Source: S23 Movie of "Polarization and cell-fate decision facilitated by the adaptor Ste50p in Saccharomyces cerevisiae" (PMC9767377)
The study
The authors treat Saccharomyces cerevisiae with the mating pheromone α-factor, which can arrest cells in G1 and make them grow a mating projection called a shmoo. They follow single cells by time-lapse microscopy to examine where the pheromone-signalling adaptor Ste50p is, how much of it there is, and how this relates to cell shape.

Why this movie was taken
It is part of the single-cell analysis of Ste50p during long pheromone exposure. The cells are a ste50Δ bar1Δ strain carrying GFP-tagged STE50 on a low-copy centromere plasmid under its natural promoter, in 2 µM α-factor. Left panel: Ste50-GFP fluorescence (green). Right panel: DIC image of the same field, showing cell shape. The paper gives 10 min between frames and 8 to 12 h of filming for its time-lapse work; this file has 49 frames, with no printed clock or scale bar.

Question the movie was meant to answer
Where is Ste50-GFP in the cell during pheromone exposure, does its distribution change over time, and does the cell's shape change?

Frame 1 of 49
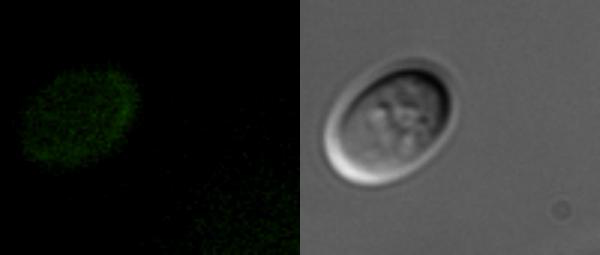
This is a single budding yeast cell, presumably of mating type a, since it is being tested with α-factor. From other work, α-factor binds the receptor Ste2 and frees Gβγ, which recruits the scaffold Ste5 and, with Cdc42, brings the kinase Ste20 to the membrane. Ste20 activates Ste11, and the signal passes through Ste7 to Fus3 and Kss1. Ste50 binds Ste11 and Cdc42, helping hold Ste11 near its activator. Fus3 then drives mating genes and, through Far1, G1 arrest and polarised growth into a shmoo. Without the protease Bar1, the cell cannot degrade the pheromone, so the stimulus should persist; because the chromosomal STE50 is deleted, the plasmid's Ste50-GFP is its only Ste50.

The experiment asks whether Ste50 relocates or changes in amount as the shape changes. At this point the cell is a smooth oval without bud or projection, consistent with G1 but not proof of arrest. Ste50-GFP is dim and spread through the cytoplasm, with a slightly stronger band along one end. That could be an early polarised pool, but the signal is close to noise, and cytoplasm displaced by a vacuole could look similar. Later frames must show whether growth starts there.

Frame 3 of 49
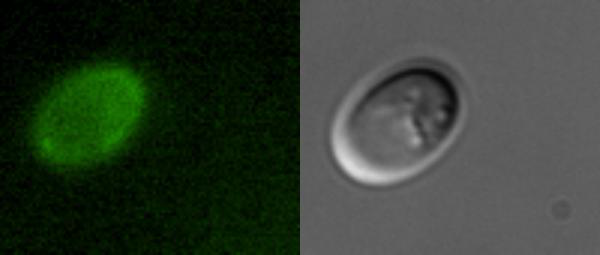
The cell keeps its smooth oval shape over about 20 minutes, so polarised growth has not visibly begun. Far1-dependent arrest could already be in place, but an unbudded outline cannot show it.

Ste50-GFP looks brighter throughout the cell, most sharply by frame 2. The empty medium brightens too, so part of this step is probably a change in imaging; new synthesis or GFP maturation could add to it, but cannot be measured here.

Ste50 remains mostly cytoplasmic. Its broad richer zone lies where DIC shows granular cytoplasm, while the other part of the cell has become smoother, probably occupied by a large vacuole. This makes displaced cytoplasm a better explanation for the band in frame 1 than an early polarity site.

A small Ste50-GFP spot now appears near the cortex at the opposite end. It could be a first cluster with Cdc42-linked signalling proteins, or cytoplasm squeezed beside the vacuole; one frame cannot decide. Persistence, followed by growth there, would favour polarity.

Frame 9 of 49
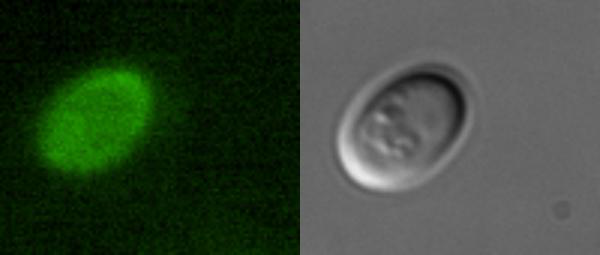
The cell stays unbudded and without a projection for another 60 minutes, about 80 in all, while it widens by about 5%. It is therefore probably alive and growing evenly, though a small focus change could add to this. That fits pheromone-induced G1 arrest; slow growth or a long G1 could look the same.

Its interior is being rearranged. The granular cytoplasm that lay at one end spreads through the middle by frames 6–7 and sits toward the opposite end by frame 9, leaving the first end smoother, probably because the vacuole has shifted or changed shape. Ste50-GFP broadly follows, becoming richer where the granular cytoplasm now lies, so much of its pattern still reads as cytoplasm moving around an organelle that excludes it.

The cortical spot of frame 3 is gone by the next frame, but Ste50 gathers at that same end again in frame 8 as a broader, brighter patch, just as granular cytoplasm arrives there, and it spreads out again by frame 9. Brief gathering is therefore not enough to mark a polarity site. A crescent at the other end, visible from frame 7, clear in frame 8 and weaker in frame 9, is a better candidate for Ste50 gathering near Cdc42, but cytoplasm squeezed beside the vacuole would also fit. No growth marks either end yet.

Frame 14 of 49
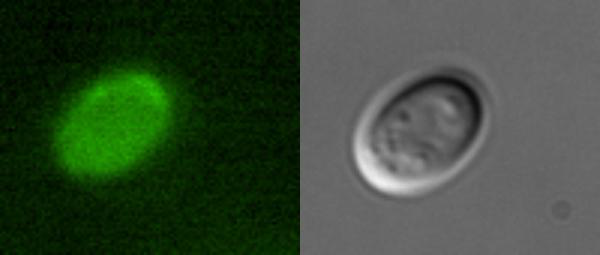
Ste50 keeps gathering near the cortex at the smoother end, away from most of the granular cytoplasm, which makes a polarity site there more likely. The enrichment recurs in every frame but shifts: in frame 10 it stretches along one flank, in frame 11 it lies around the tip and down the other flank, by frame 13 it is a short cap, and in frame 14 a broader arc with a weaker patch on the first flank. In other work, Cdc42 patches wander under uniform pheromone before settling; Ste50 may be tracking such a patch here.

In frame 11 a dim oval, probably vacuole, sits inside this rim, so squeezed cytoplasm could still explain part of it. That oval is much less distinct in frames 13–14 while the cap remains, which favours recruitment. Most Ste50 stays cytoplasmic.

About 130 minutes in, the cell remains unbudded and oval, so any polarity has not yet produced visible outgrowth.

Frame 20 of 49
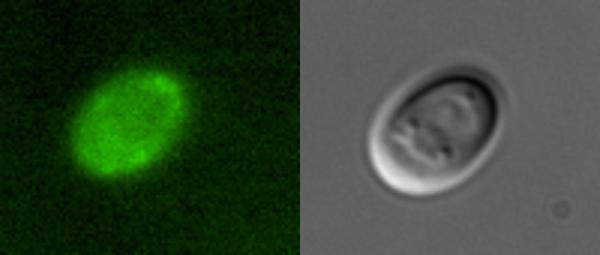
Ste50 now keeps its cortical pool at the same end of the cell for a further 60 minutes, which fits a polarity site becoming more confined than the one that ranged along the flanks earlier. The pool still changes form: it is an arc in frame 15, a compact patch just to one side of the tip in frames 16-17, an arc again in frame 18, and a short, bright patch at the tip in frame 20. That flicker suggests Ste50 exchanges between cortex and cytoplasm, probably following Cdc42-linked partners not labelled here.

The probable vacuole is distinct again just inside this end in frames 19-20, dim for Ste50-GFP and outlined in DIC. It may shape the surrounding rim, but the tip patch is brighter than most of that rim and persists when the oval is faint, so recruitment remains likelier. Patches near the opposite end in frame 20 lie in granular cytoplasm and may be transient.

At about 190 minutes the cell is still oval and unbudded: arrest looks more likely, yet Ste50 enrichment has not produced a visible shmoo.

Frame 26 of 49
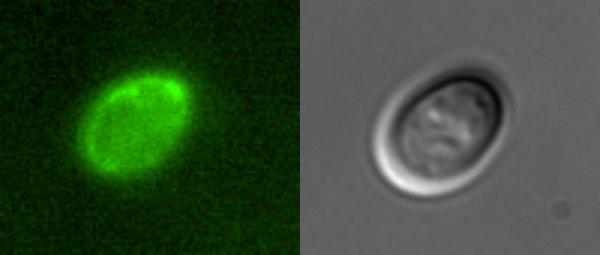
Ste50 concentrates strongly at the cortex late in this hour, after a gradual build-up. In frame 21 one weak patch lies on a flank; in frames 22–23 Ste50 gathers near the tip; and in frames 23–24 a further spot appears on the opposite flank. In frame 25 a bright band runs from the tip along that same flank, and in frame 26 it resolves into a tip patch and a flank patch joined by a weaker rim. The brightest Ste50 rises from about 1.2 times the mid-cell signal in frame 21 to 1.3 in frame 24 and 1.6 in frames 25–26. Because Ste50 still ranged over both flanks, my earlier reading of a more confined site was premature.

The rise probably reflects Ste50 joining a growing Cdc42-linked polarity patch, where positive feedback can amplify recruitment; the flank spot may have seeded the band. Two patches could be competing, as Cdc42 clusters do in budding cells (PMC4728132). A small focus change may sharpen the rim, and a dim area beneath the flank band, possibly vacuole, may add contrast, but neither readily explains such one-sided enrichment.

At about 250 minutes the cell remains oval and unbudded. Since the start it has become about 9% wider but only 3% longer, roughly a quarter more volume if it is round in cross-section, so it is growing, but evenly rather than at the Ste50-rich end.

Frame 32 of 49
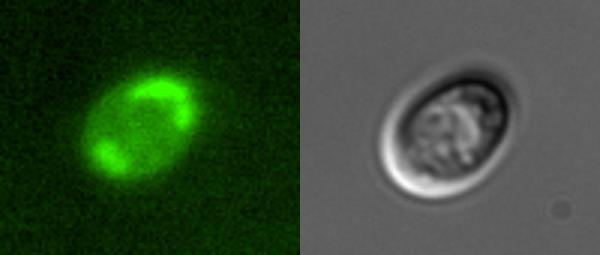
Ste50 gathers into two lasting pools at opposite ends of the cell. The long flank band draws in toward the tip, and by frame 28 it and the tip patch form one thick cap, so they appear to have merged rather than one outcompeting the other. A smaller patch on the tip's other flank joins the cap from frame 28. A second pool begins as a thin arc at the opposite end in frame 27 and becomes a compact patch by frame 30. The cytoplasm between them dims by about 15% from frame 28 to 32, consistent with Ste50 being drawn from a shared pool, though bleaching could contribute.

The rest of the cell changes too. Its widening stops at about frame 27, and in DIC the granules, which had changed places from frame to frame since the start, move less and less and nearly hold their pattern by frames 30–32, while the interior gains contrast.

Stable recruitment by Cdc42-linked complexes could explain the pools, but in budding cells competing Cdc42 clusters normally resolve to one within minutes (PMC4728132), so two lasting ones would be unusual. Alternatively, the cytoplasm may be stiffening and its proteins assembling, as in energy-starved yeast, where organelle movement also falls (PMC4850707). The movie does not report which. Squeezed cytoplasm alone is a weak explanation, because earlier vacuole shifts changed Ste50 brightness only slightly.

At about 310 minutes the cell is still unbudded, with no clear projection at either end.

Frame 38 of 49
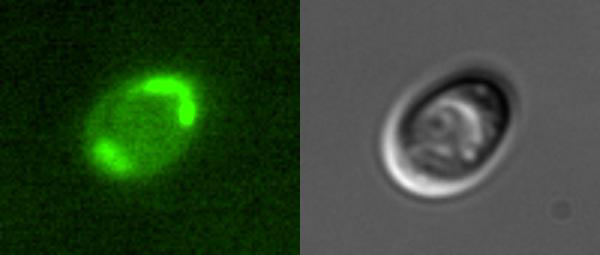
The cell's interior has almost stopped moving. From frame 33 to 38 the granules and curved boundaries seen in DIC keep nearly the same places for about an hour, to about 370 minutes, whereas in the first four hours they rearranged within 10 minutes. The cell's length and width have also been constant since about 270 minutes. Ste50 stops relocating with them: both pools hold their places, and the main change is that the cap's flank end brightens by frame 33 and stays dense. The cytoplasm between them keeps losing signal, by about another 15%, so Ste50 may still be joining the pools, although bleaching could add to the loss.

A still interior, halted growth and dense protein pools together suggest a cell that has gone dormant, is badly stressed or is dying. In energy-depleted yeast, an acidified cytoplasm becomes solid-like, organelles slow and many proteins assemble (PMC4850707); that could be happening here, but nothing in the movie reports energy, pH or viability. A stable Cdc42-linked site could also hold Ste50, yet such sites normally direct growth and none is seen.

In DIC a rounded body, perhaps a large vacuole, becomes better outlined, and its edge follows the inside of the cap, so it may shape the pool. It does not explain the pool by itself: Ste50 signal over the body is about as strong as beside it, and the cap is more than twice as bright as either.

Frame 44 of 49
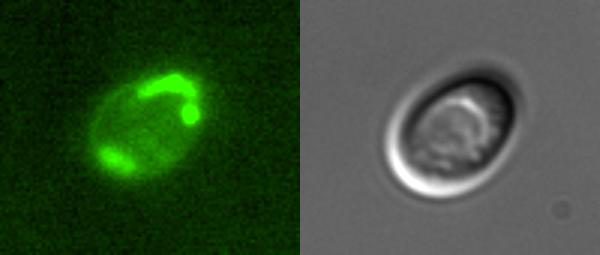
Ste50 reshapes its cap without moving it. A notch appears between the cap's dense flank end and the rest in frame 40, nearly fills in frame 41, then reopens and is deepest in frame 44, where the flank end has rounded up from a rod into a compact spot. The spot stays joined to the arc: Ste50 in the neck remains much brighter than in the surrounding cytoplasm. Squeezed cytoplasm alone would not readily make such a discrete round body, so Ste50 is probably held in an assembly, either a signalling cluster or a protein aggregate or condensate in a stressed cell. Rounding would suit a condensate, but photobleaching recovery would be needed to test for exchange.

The pool at the opposite end persists. The cytoplasm between the pools dims only slightly more and levels off near frame 43, about 35% below its value at frame 28. A faint rim of Ste50 along the cell edge around a slightly dimmer interior, clearest in frames 42–44, could reflect a large vacuole or a thin cortical layer of Ste50.

At about 430 minutes the granules still hardly move and the cell has no bud or projection. The persistent stillness supports a dormant or failing cell more than one about to polarise.

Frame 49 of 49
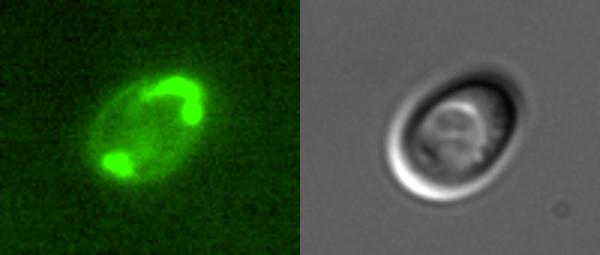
Ste50 thickens the neck between its flank spot and the arc: the notch is still visible in frame 45 and is filled by frames 46–49, so the cap is one broad body again. The opposite pool breaks into a main patch and a small second spot in frames 45–47, then becomes compact and brighter within 10 minutes at frame 48. Such remodelling argues against a wholly inert aggregate. Ste50 may be exchanging within a condensate or a Cdc42-linked cluster, though a focus shift could help sharpen the second pool, and saturation hides changes inside the cap.

The signal over the middle of the cell, which had fallen for two and a half hours, now recovers by about a tenth to a sixth. Bleaching could not produce a rise, so some Ste50 may be returning to the cytoplasm or still being made; a change in imaging or focus could also contribute. In DIC the rounded body remains inside the cap, and the granular pattern, nearly fixed for over two hours, shifts a little around frames 48–49. The interior is therefore not completely immobile.

At about 480 minutes, Ste50 has gone from diffuse, through mobile patches, to two lasting pools, while the cell stays oval, unbudded and without a shmoo. Ste50 concentration alone was therefore not enough for visible outgrowth here; whether these pools are signalling remains untested.

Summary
In pheromone-treated yeast, other work shows that Ste50 links Ste11 to Cdc42, helping pass the signal to Fus3, which drives G1 arrest and polarised growth. Here one cell changes its Ste50 pattern greatly without making a bud or shmoo. For about 80 minutes Ste50-GFP is mostly cytoplasmic, broadly following granular cytoplasm displaced by a probable vacuole. From about 90 to 230 minutes it forms weak cortical patches that shift around one end and its flanks, as Cdc42-linked patches might. Over these hours the granules keep moving and the cell widens by about 9%, evenly. At 240–250 minutes a strong one-sided band appears. By about 310 minutes Ste50 occupies a thick cap at that end and a compact pool at the other, while the cytoplasm between them dims. As the pools form, widening stops (about 260 minutes) and the granules slow, then nearly freeze (from about 310 minutes). Both pools last to 480 minutes; the cap's flank end rounds into a spot that stays joined to the rest. The change looks like a switch in the state of the whole cell, probably dormancy, stress or failing viability, as much as polarisation.

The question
The movie partly answers it. Distribution clearly changes: Ste50-GFP is mostly diffuse in frames 1–9, in weak shifting cortical patches in frames 10–24, strongly enriched on one side in frames 25–26, and held in two pools from about frame 28 to frame 49. Shape changes only by slight even widening: the cell is oval, with no bud or projection, in every frame. It therefore shows that Ste50 can concentrate without a shmoo forming, at least in this cell. It does not show whether the pools are at the plasma membrane, are signalling or depend on pheromone, because there is no membrane, pathway or untreated control. Whole-cell Ste50-GFP signal nearly doubles from frame 3 to 28, before much saturation, but the medium brightens in similar proportion, so a rise in Ste50 is possible but not established; later, saturation hides the total.

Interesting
First, Ste50 collects at opposite ends instead of one (frames 28–49). Competing Cdc42 clusters in budding yeast normally resolve to one within minutes (PMC4728132), so two polarity sites lasting over three hours would be unusual; assemblies or confinement beside a large organelle are alternatives. I am confident of the pattern, not its cause. Imaging Ste50 with Cdc42-GTP and Bem1 reporters, a vacuolar membrane dye and a free cytoplasmic fluorophore would separate these.

Second, the cell stops widening and its interior nearly freezes as the pools form. Companion cells in this study, one making a shmoo and one not, keep rearranging their interiors to the end, so long filming alone does not impose this. Energy-starved yeast show a solid-like cytoplasm, stilled organelles and widespread protein assembly (PMC4850707). I am confident of the stillness, less so of the cause. Particle tracking, a cytosolic pH sensor, a viability dye, a FUS1 reporter and pheromone washout would test it.

Third, the pools are not wholly inert: the cap's neck narrows by frame 44 and refills by frame 46, the second pool breaks up and compacts, and mid-cell signal recovers slightly after frame 44. This suggests slow remodelling, perhaps of a condensate or signalling cluster; confidence is moderate to low, since focus shifts could contribute. Photobleaching recovery, three-dimensional imaging and Hsp104 co-localisation would help.

